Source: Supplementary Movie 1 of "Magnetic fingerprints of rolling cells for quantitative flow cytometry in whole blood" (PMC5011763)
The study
The authors build a flow cytometer that detects cells magnetically instead of optically. Cells or reference beads carrying magnetic nanoparticles flow through a microfluidic channel on a silicon sensor chip. A permanent magnet under the chip pulls them towards the surface, and they pass thin magnetic-field sensors (giant magnetoresistance stripes).

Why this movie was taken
It accompanies the description of how labelled objects travel over the chip surface to the sensors. The view is a single panel, green signal on black, with no printed labels, clock or scale bar. The paper does not say what is green here or whether the objects are blood cells or polystyrene beads; elsewhere it uses nanoparticles that are both magnetic and fluorescent on 12 µm beads. Which spots are the objects of interest and which are background is not stated. The general setup uses a microscope camera at 30 frames per second; the timing, scale and flow rate of this movie are not given.

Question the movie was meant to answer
How does a magnetically labelled object move along the chip surface under flow?

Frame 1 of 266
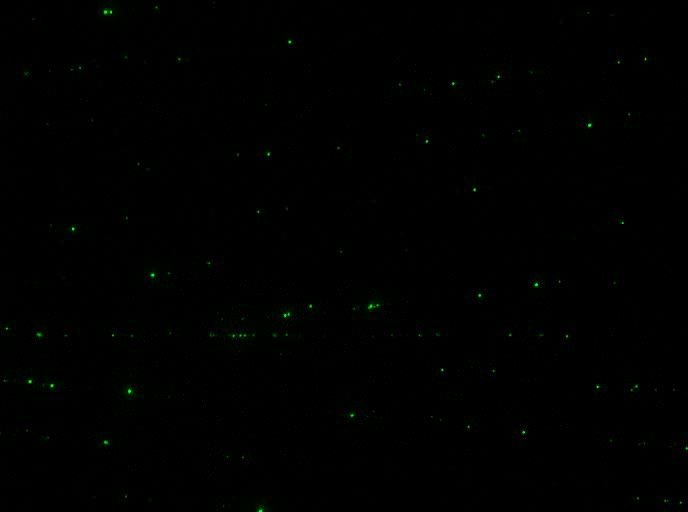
The system is a magnetic transport surface: a cell or bead carrying magnetic nanoparticles is pulled onto the chip by the magnet below, while flow pushes it along toward the magnetoresistive sensors. Near a wall, laminar flow is slowest at the surface and faster above it, so an object held there feels both drag and a torque. If the surface grips it, it should roll; if not, it should slide, or stall where adhesion wins. That matters because a sensor reads the stray field of the label, which depends on height, orientation and speed as the object passes. The movie should show which kind of motion dominates.

At the start, many small emitters are scattered over the surface, some bright, many faint. They probably differ in the amount of fluorescent label or in focus, and they may be free nanoparticle clusters, labelled objects, or material already stuck; none shows a resolvable cell or bead outline. Many lie in strings. One straight row crosses much of the chip below its middle, and fainter oblique strings on either side close in on it toward the same end. Streamlines alone would hardly draw such a fan. It resembles the magnetic strips in the study's second movie, where oblique strips converge toward a central one that carries the cells, so the strings probably trace label caught along such guides. A single frame cannot separate moving objects from stuck ones, or show the flow direction.

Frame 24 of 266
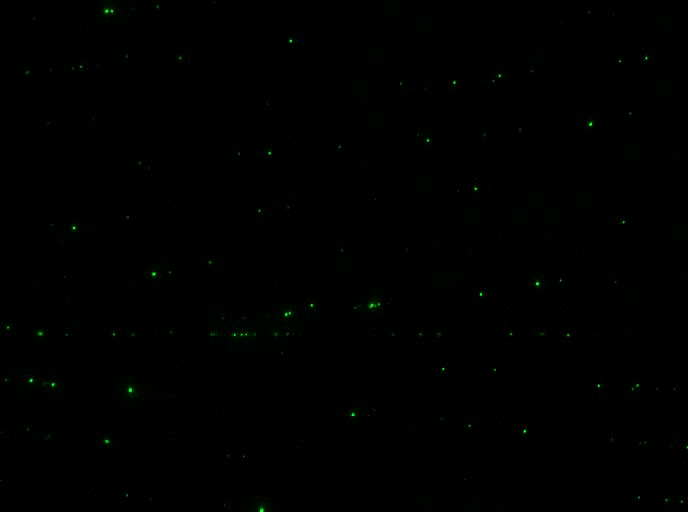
None of the visible emitters travels over the chip surface in this interval. Every emitter that can be followed keeps its distance from its neighbours, and the only displacement is a tiny jitter shared by the whole field, which is the chip or camera moving rather than transport. Particles loose in the flow would drift downstream, and small free ones would also jiggle independently, so these emitters are probably nanoparticles or labelled debris held on the surface, where adhesion together with the magnet's downward pull outweighs the drag on them.

The straight row below the middle is just as still, which weakens the idea that it is a stream of particles caught in transit and favours material lodged along a surface feature. This stationary population can serve as a reference for any object that does move. Whether flow is off, or running with no labelled object yet in view, cannot be told, so rolling versus sliding remains untested.

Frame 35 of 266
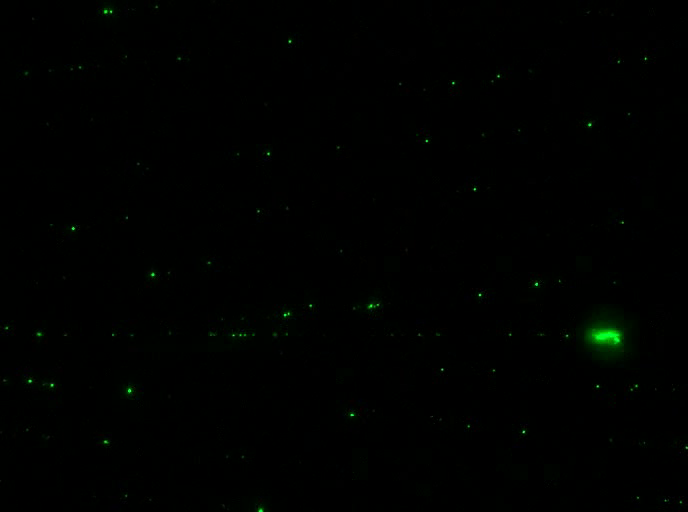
A much brighter, larger object, probably a labelled cell or bead carrying many nanoparticles, has entered the field and is being carried along the line of the straight row, while the small emitters stay put. Drag therefore exceeds whatever holds it at the surface. The object advances by similar distances between distinct views; identical views in between look like repeated camera images, so they are not evidence of stalling.

Its bright label changes from stacked streaks to a compact patch with a tail, then to a bar with a bent end. Unevenly labelled patches turning past the camera would do this, which hints at rolling, but motion blur during exposure could also stretch them, and no full cycle is visible yet.

Its path lies on the row, so the row probably marks a preferred track: a guiding edge or magnetic feature, or label shed by earlier objects. That refines my reading of it as merely lodged material.

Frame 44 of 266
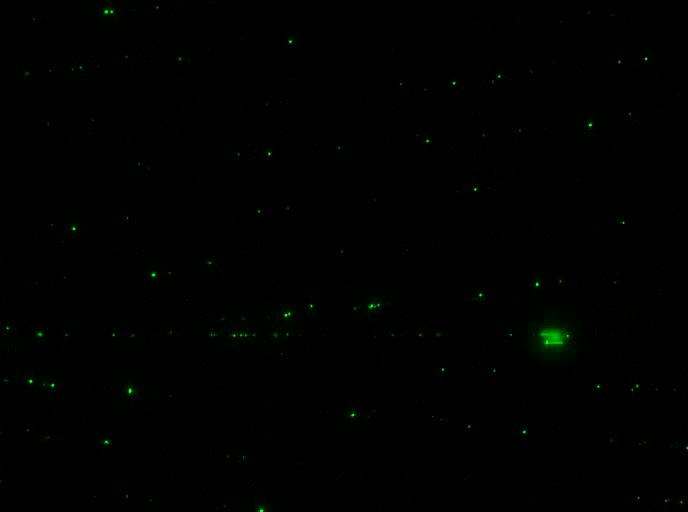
The labelled object keeps moving along the straight row, and its label again presents a different face, which strengthens the case for rolling. It makes one distinct advance of nearly two widths of its bright patch; the repeated views on either side give no sign of stalling. A sphere of roughly that width rolling without slip would turn a little over half a revolution, enough to replace the bright bent bar with the dimmer stacked streaks seen now. Those streaks resemble its first view, so the same face may be returning, but sampling this coarse cannot fix a period.

The streaks lie along the direction of travel while stuck emitters stay round, so motion during exposure probably accounts for much of their length. This advance is over half again as long as the two before it. Part of that may be apparent, since bright label shifts around the body as it turns, but a brief speed-up would also lengthen the streaks, so blur and rotation cannot be separated on this view alone.

The object has passed a small emitter on the row without moving it, so that particle is firmly held.

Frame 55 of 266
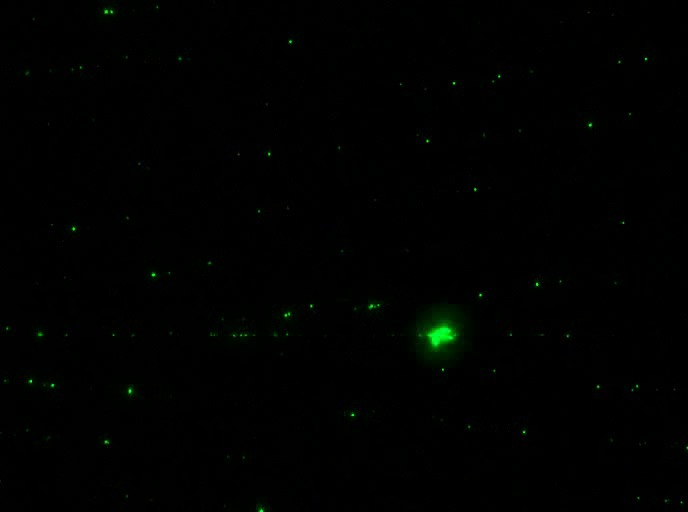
The labelled object is very probably rolling along its track, because its label now alternates regularly with distance. Dim stacked streaks give way to a bright compact wedge, then streaks, then a bright patch, over three nearly equal advances. Similar views return every two advances, about three widths of the label, close to one circumference of a sphere that size. That fits rolling with little slip, though sampling only twice per cycle could hide extra turns, and glow blurs the true diameter.

Rolling may also explain the alternation: the contact point is momentarily almost still, while the top moves at twice the object's speed. A label patch near the chip would stay sharp and one on top would smear, so the blur I treated as a competing explanation may itself reflect rotation.

The steady pace shows drag balancing surface resistance, without arrest. A much fainter streak above the row seems to travel the same way slightly faster, perhaps a small particle higher in the flow. Stuck emitters remain in place.

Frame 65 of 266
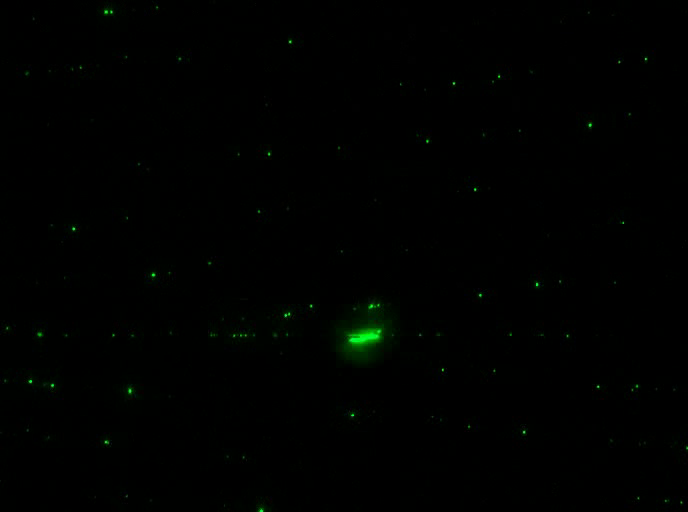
The labelled object keeps rolling along the same straight track at a nearly constant pace. In two similar advances the bright patch gives way to a dimmer face with separate spots along one flank, then to a bright, narrow bar. Simple sliding would keep one face toward the camera, so this further dim-bright alternation supports roughly half a turn per advance, though a whole extra turn could still pass unseen.

The bright face returns as a bar rather than the earlier patch, so it is not an exact repeat: the turn per advance is probably not exactly one half, or the rotation axis wobbles. The bar also lies slightly oblique to the track, which motion blur from straight travel alone would not produce, so it probably reflects the shape of the label patch or its rotation during exposure.

An emitter on the row stays put after the object passes, and the cluster beside its path is undisturbed. The rolling object neither sweeps up these particles nor visibly slows against them, so drag still exceeds local adhesion.

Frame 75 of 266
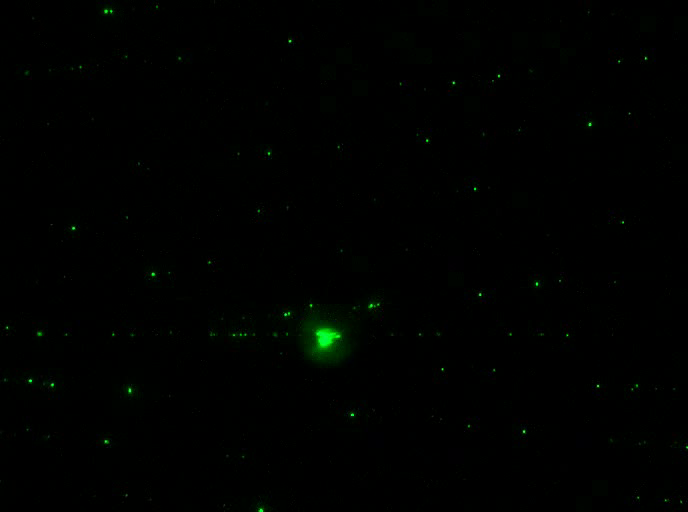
The labelled object is still being driven along the row and probably still rolling, but its rotation is less regular than I claimed. It makes one distinct advance, about as long as earlier ones, and the narrow bright bar becomes a compact bright wedge much like one seen before. A dim face was due here, so the dim-bright alternation does not hold, and my half turn per advance was too firm.

A turn somewhat different from one half would shift which face each view catches; some slip or a wobbling axis could do the same. The size is uncertain too: if the round glow around the wedge approximates the whole bead or cell, rather than scattered light, rolling without slip would give only about a quarter turn per advance. Changing faces therefore support rotation without measuring slip.

The steady advance still shows drag overcoming surface resistance, while neighbouring emitters remain held on the chip.

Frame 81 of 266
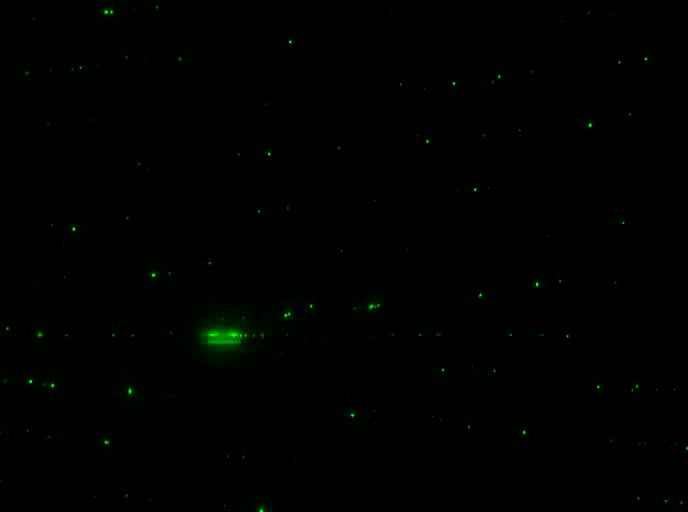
The labelled object is still being carried along the row, probably rolling, but its two distinct advances are unequal, the second over half again as long as the first. My near-constant pace therefore does not hold here: it may have sped up as its grip changed, or a camera image may be missing.

The bright wedge gives way to a mottled face with sharp spots along one flank, then to parallel streaks. Both are views seen before, so label patches recur as the body turns. Sharp and smeared views in succession fit rolling, with patches slow near the chip and fast on top, though a real speed-up would also lengthen the streaks.

Most particles on the row reappear in place behind it, but one faint emitter is missing and another appears slightly farther along. The object may have nudged a weakly held particle or shed one, a first hint that it can alter its track.

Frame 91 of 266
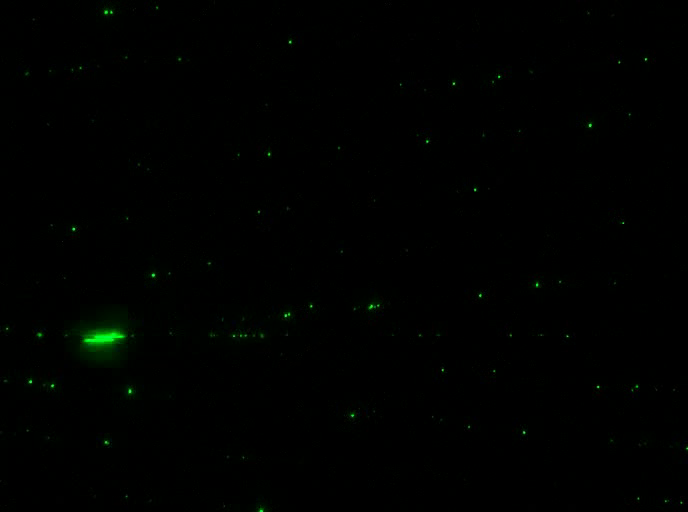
The labelled object has settled into a faster pace along the row, and it is probably rolling. Its two distinct advances are almost equal, but both match the long one just before them, at about one and a half times the usual advance farther upstream. The jump I noted last time was therefore no missing image or passing disturbance: drag now drives the object faster, so resistance has fallen or the local flow is stronger. Weaker magnetic pull, a change in the guiding track or poorer grip could each do this; the movie does not separate them.

At this steady higher speed its label goes from long parallel streaks to a short, dim patch with a sharp spot on one flank, then to a bright, elongated and slightly oblique bar. The spot is telling. A faint free particle beside the row smeared earlier over roughly a third of its own advance, so a sliding body should now smear every label patch by most of its own width. The spot is as narrow as a stuck emitter, and no stuck emitter lies there. A patch close to the momentarily still contact point of a rolling body would look like this, while patches passing over the top would make the streaks. Small amounts of slip remain possible.

Particles uncovered behind the object stay fixed, including a faint one it has just crossed, so I see no new sign of it dragging material along.

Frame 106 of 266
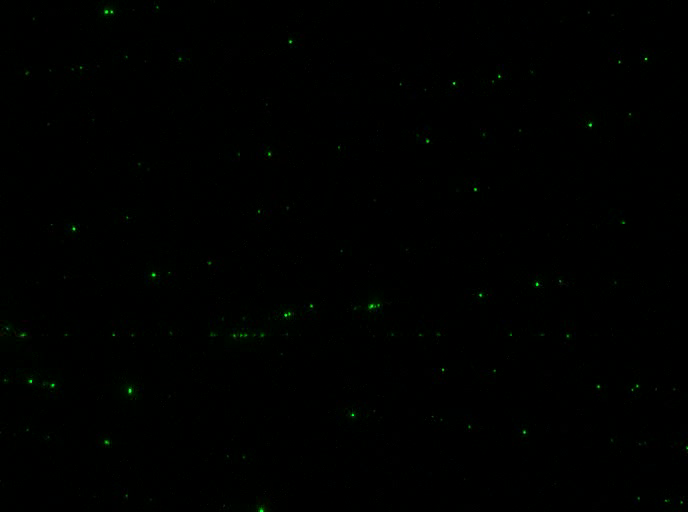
The labelled object rolls out of view along its track without arresting, so the downward pull of the magnet and surface adhesion never hold it against drag within this field. Its oblique bar gives way to a compact bright wedge, then to a dim, mottled face with spots at the flank. These faces have all appeared before, which supports continued rotation, though the last view is cut off and its advance cannot be measured well.

The object has probably altered its track. A fairly bright emitter on the row just ahead of it is gone from its original place after it passes, and a similar one now sits a fraction of an object width downstream. With the similar shift I noted earlier, this suggests that a rolling body can push or briefly pick up a weakly held particle and set it down again. It could also have shed a new one. Other emitters it crossed are unmoved, so attachment strength varies, and repeated passages could help build the row.

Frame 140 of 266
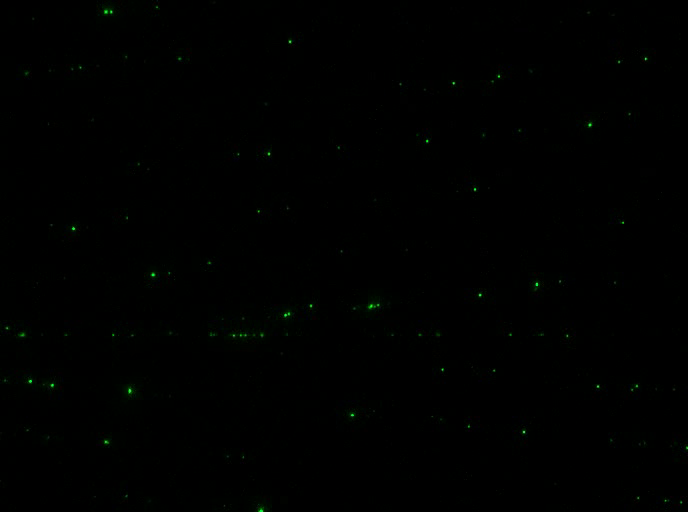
The surface population is at rest again. No labelled object crosses the chip once the rolling one has gone, and every emitter that can be followed keeps its place, apart from a slight jitter shared by the whole field.

The useful result is what the roller left behind. The row particle that seems to have been shifted or newly shed near the exit stays exactly where it appeared, neither drifting downstream nor wobbling by itself. If it was moved, it must have been recaptured quickly, probably by adhesion together with the magnet's pull. A small particle sits low in the slowest flow and feels little drag, whereas a whole bead or cell reaches into faster flow and is pushed along. That would explain why large objects travel while label fragments remain.

The stillness cannot show whether flow continues, because particles held this firmly would look the same either way. The gap does suggest that labelled objects arrive sparsely, which would let a sensor register them one at a time.

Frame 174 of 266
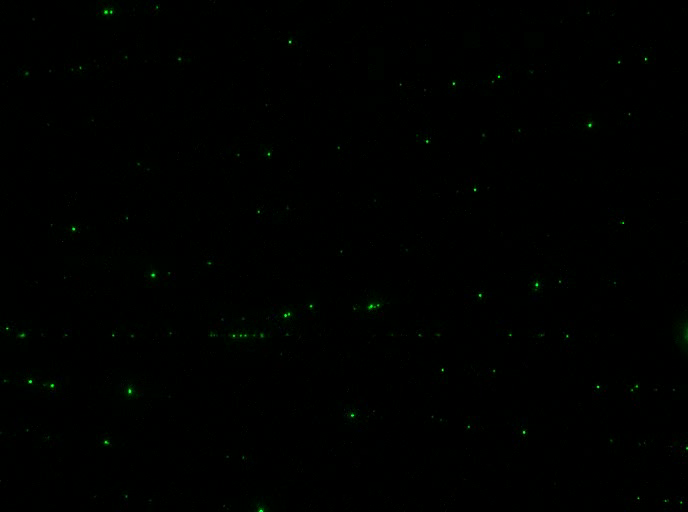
Flow continues while the surface is at rest, and a second labelled object is probably arriving. Late in the quiet interval a very faint, elongated smear crosses most of the field away from the row in three successive views. It travels the same way as the first roller but covers four to six times its distance per view. It is probably a labelled particle, cell or bead carried well above the surface, out of focus and unheld, which is what faster flow above the wall should do to it. The stillness of the small emitters therefore reflects attachment, not stopped flow.

A broad glow then appears at the upstream edge, exactly in line with the row. It is far larger than any stuck emitter, as expected of a body carrying many nanoparticles, but most of it is still out of view, so its motion and rotation are not yet visible.

Two large objects on one line strengthen the idea that the row is a transport lane. The fan of emitter strings closing on it makes a magnetic guide likely. In the study's second movie, labelled cells run along a central strip that oblique strips converge on, and in other devices soft magnetic strips deflect labelled cells in flow (PMC12844116).

The stuck emitters are unchanged, including the one left near the exit, so the first roller's trace has persisted and the newcomer can test how firmly it is held.

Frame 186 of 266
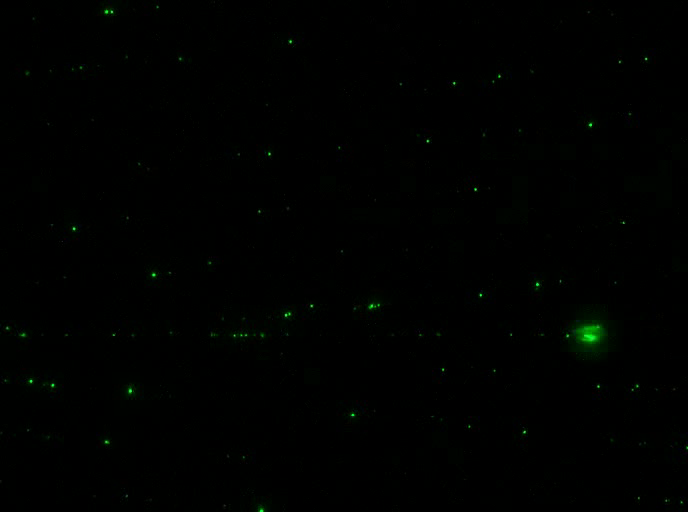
The second labelled object is now confirmed. It is carried along the same row in the same direction as the first, and is probably also rolling. Its two distinct advances are nearly equal, each about one and a half widths of its label, much like the first object's, so drag and surface resistance appear to balance again.

Its label changes from a long streak beside compact spots, to crossed oblique strands, then to a smeared patch of parallel bands. The first of these views is the most telling: sharp spots and a streak share one exposure, whereas sliding would smear every patch equally. In a rolling body, patches near the chip hardly move while those on top sweep past, though the streak could also be a truly elongated patch.

Several patches show at once, so this body probably carries label over more of its surface. It has just reached the first bright particle on the row, which has not moved, so the test of how firmly such particles are held is only beginning.

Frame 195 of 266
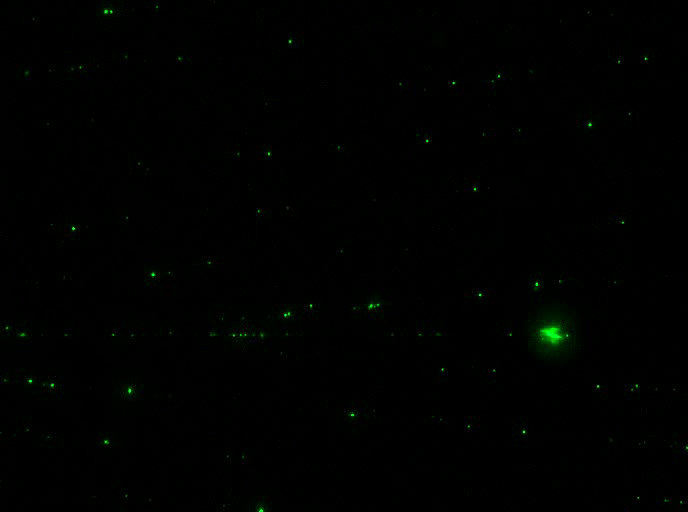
The second labelled object rolls on past the first bright particle on its track without dislodging it. That particle lay just ahead of the object and now sits just behind it in the same place, so its attachment withstands both contact and the flow disturbed by a passing body. This matches most particles the first roller crossed and suggests that the one it seemed to shift was unusually weakly held, or newly shed.

The object makes one distinct advance, again about one and a half label widths, so drag and surface resistance still look balanced. Its smeared parallel bands give way to a brighter, sharper patch of jagged, oblique strands, resembling the crossed strands seen one advance before the bands. A similar face returning after two advances fits rolling at roughly half a turn each, as first suspected for the other object, but the resemblance is loose and extra turns could be missed. The sharper view may show label near the slow contact side, although out-of-focus glow hides the body's true edge.

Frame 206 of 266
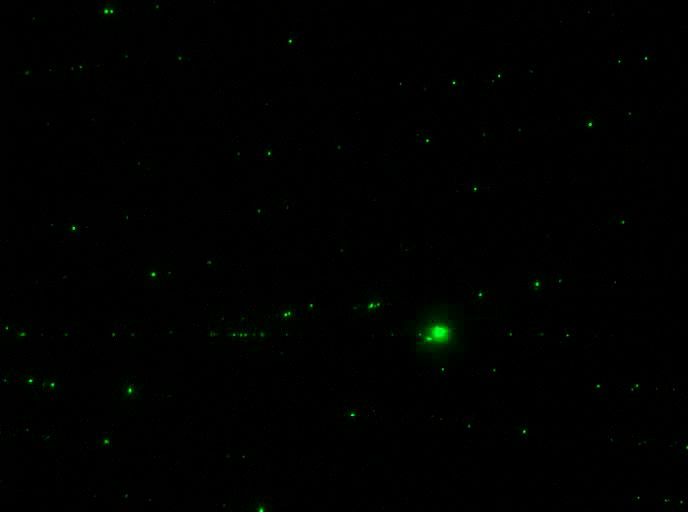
The second labelled object keeps rolling along the row under drag, and its rotation proves no more regular than the first one's. It makes three distinct advances, and over the first two its jagged strands give way to a blunt banded patch and then to similar strands. That face returns after about three label widths of travel, close to one circumference of a sphere that size, which fits rolling with little slip. The next face should have been banded; instead there is a compact, very bright patch with a small separate spot on its leading flank. So the turn per advance probably differs from one half, or the axis wobbles, and the half-turn I suggested last time was too neat.

The three advances are nearly equal, the middle one only slightly the longest. Bright label shifting around the body as it turns could account for that, so drag and surface resistance still look balanced.

Another row particle reappears in place behind it, again more firmly held than the passing body can overcome.

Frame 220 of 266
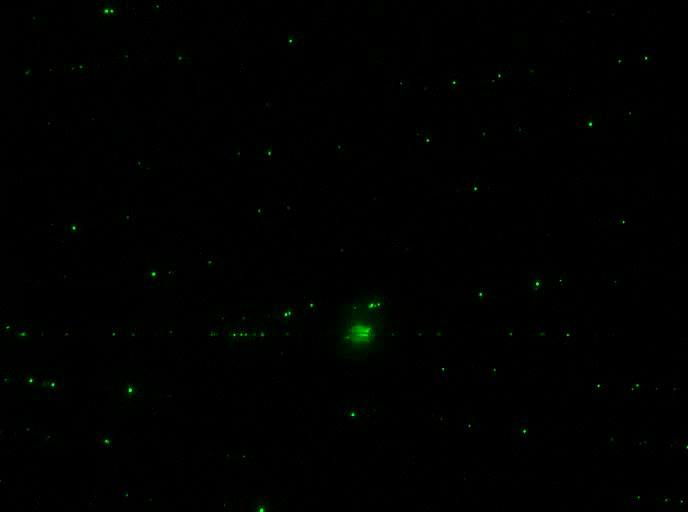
The second labelled object is still carried along the row and is probably rolling, with a more regular turn than I allowed last time. Its compact bright patch gives way to jagged strands, then to dimmer parallel bands drawn out along the direction of travel. The strands have now come back at every second distinct view since this object entered, so I rejected the rough half-turn per advance too quickly. The face between them still varies, so some axis wobble or slip is likely, and hidden extra turns cannot be excluded.

The bands suit label passing over the fast-moving top, where motion during exposure spreads its light. A speed surge is a poor explanation, because the two advances are only slightly unequal, the later one shorter. Drag and surface resistance therefore stay roughly balanced.

Faint row particles reappear in place behind the object, and the cluster just beside its path is undisturbed, so the passing body again fails to overcome their attachment.

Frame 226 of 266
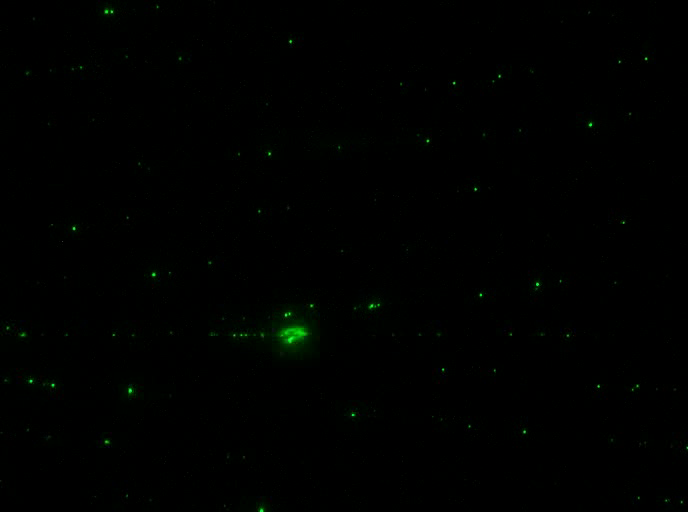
The second labelled object is still driven along the row and is probably rolling, but its rotation has slipped out of the simple alternation I described last time. Its two distinct advances are a little shorter than before on average, the second slightly longer than the first, and label shifting around the turning body could explain that difference. The drawn-out bands give way to a compact, lobed patch where strands were due, and arched, oblique strands appear one view later. If these are the same face, the turn per advance is somewhat different from half a revolution, so the mismatch slowly builds up; a wobbling axis or a little slip could do the same.

The object now passes beside a bright cluster and nears the densest stretch of the row, all still in place. Far from the row, a second very faint, elongated smear is visible in both views and travels the same way, covering roughly seven times the roller's distance between them. It is probably a labelled object carried higher in the flow. Seen together, the two show what the surface does: the object held there creeps, while the unheld one is swept past in the faster layers above.

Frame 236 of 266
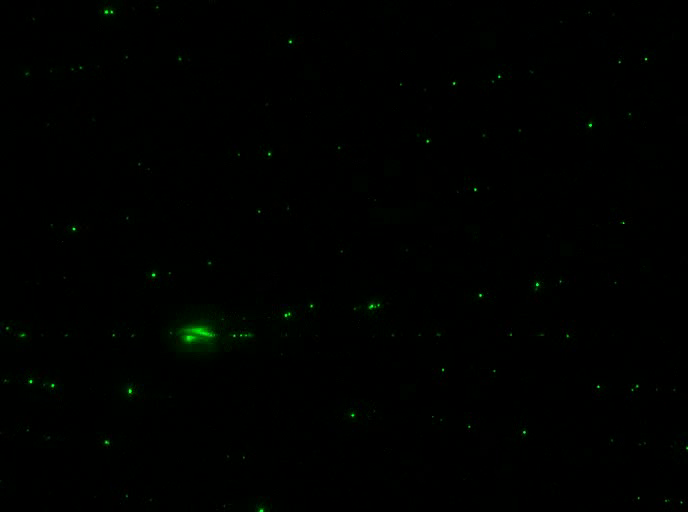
The second labelled object is still driven along the row by drag and is probably rolling, and it has sped up. Its two distinct advances are about a fifth and a third longer than its usual ones upstream. The first object also quickened on reaching this stretch, by more. Two objects changing pace at the same place point to the track or the local flow rather than to the objects themselves. An oblique string of emitters closes on the row here, so the guide or its pull may change, though the movie does not show that directly. Meanwhile the fast faint smear moves on by another large step, over five times the roller's, which confirms quick flow above the surface.

The arched strands give way to a bright, blunt double band, then to oblique strands again, so a similar face returns after two advances, although part of the band's sharp lower edge may be stuck row particles shining beneath or through the body.

Three bright row particles reappear unmoved behind the object, but the next two upstream, one faint and one brighter, are missing from their places, and a single broader emitter now sits just downstream, up to half a label width from them. As with the first roller, the object has probably nudged weakly held particles, here perhaps packing two together, or removed some and shed another. My earlier impression that the second object leaves the row untouched therefore no longer holds.

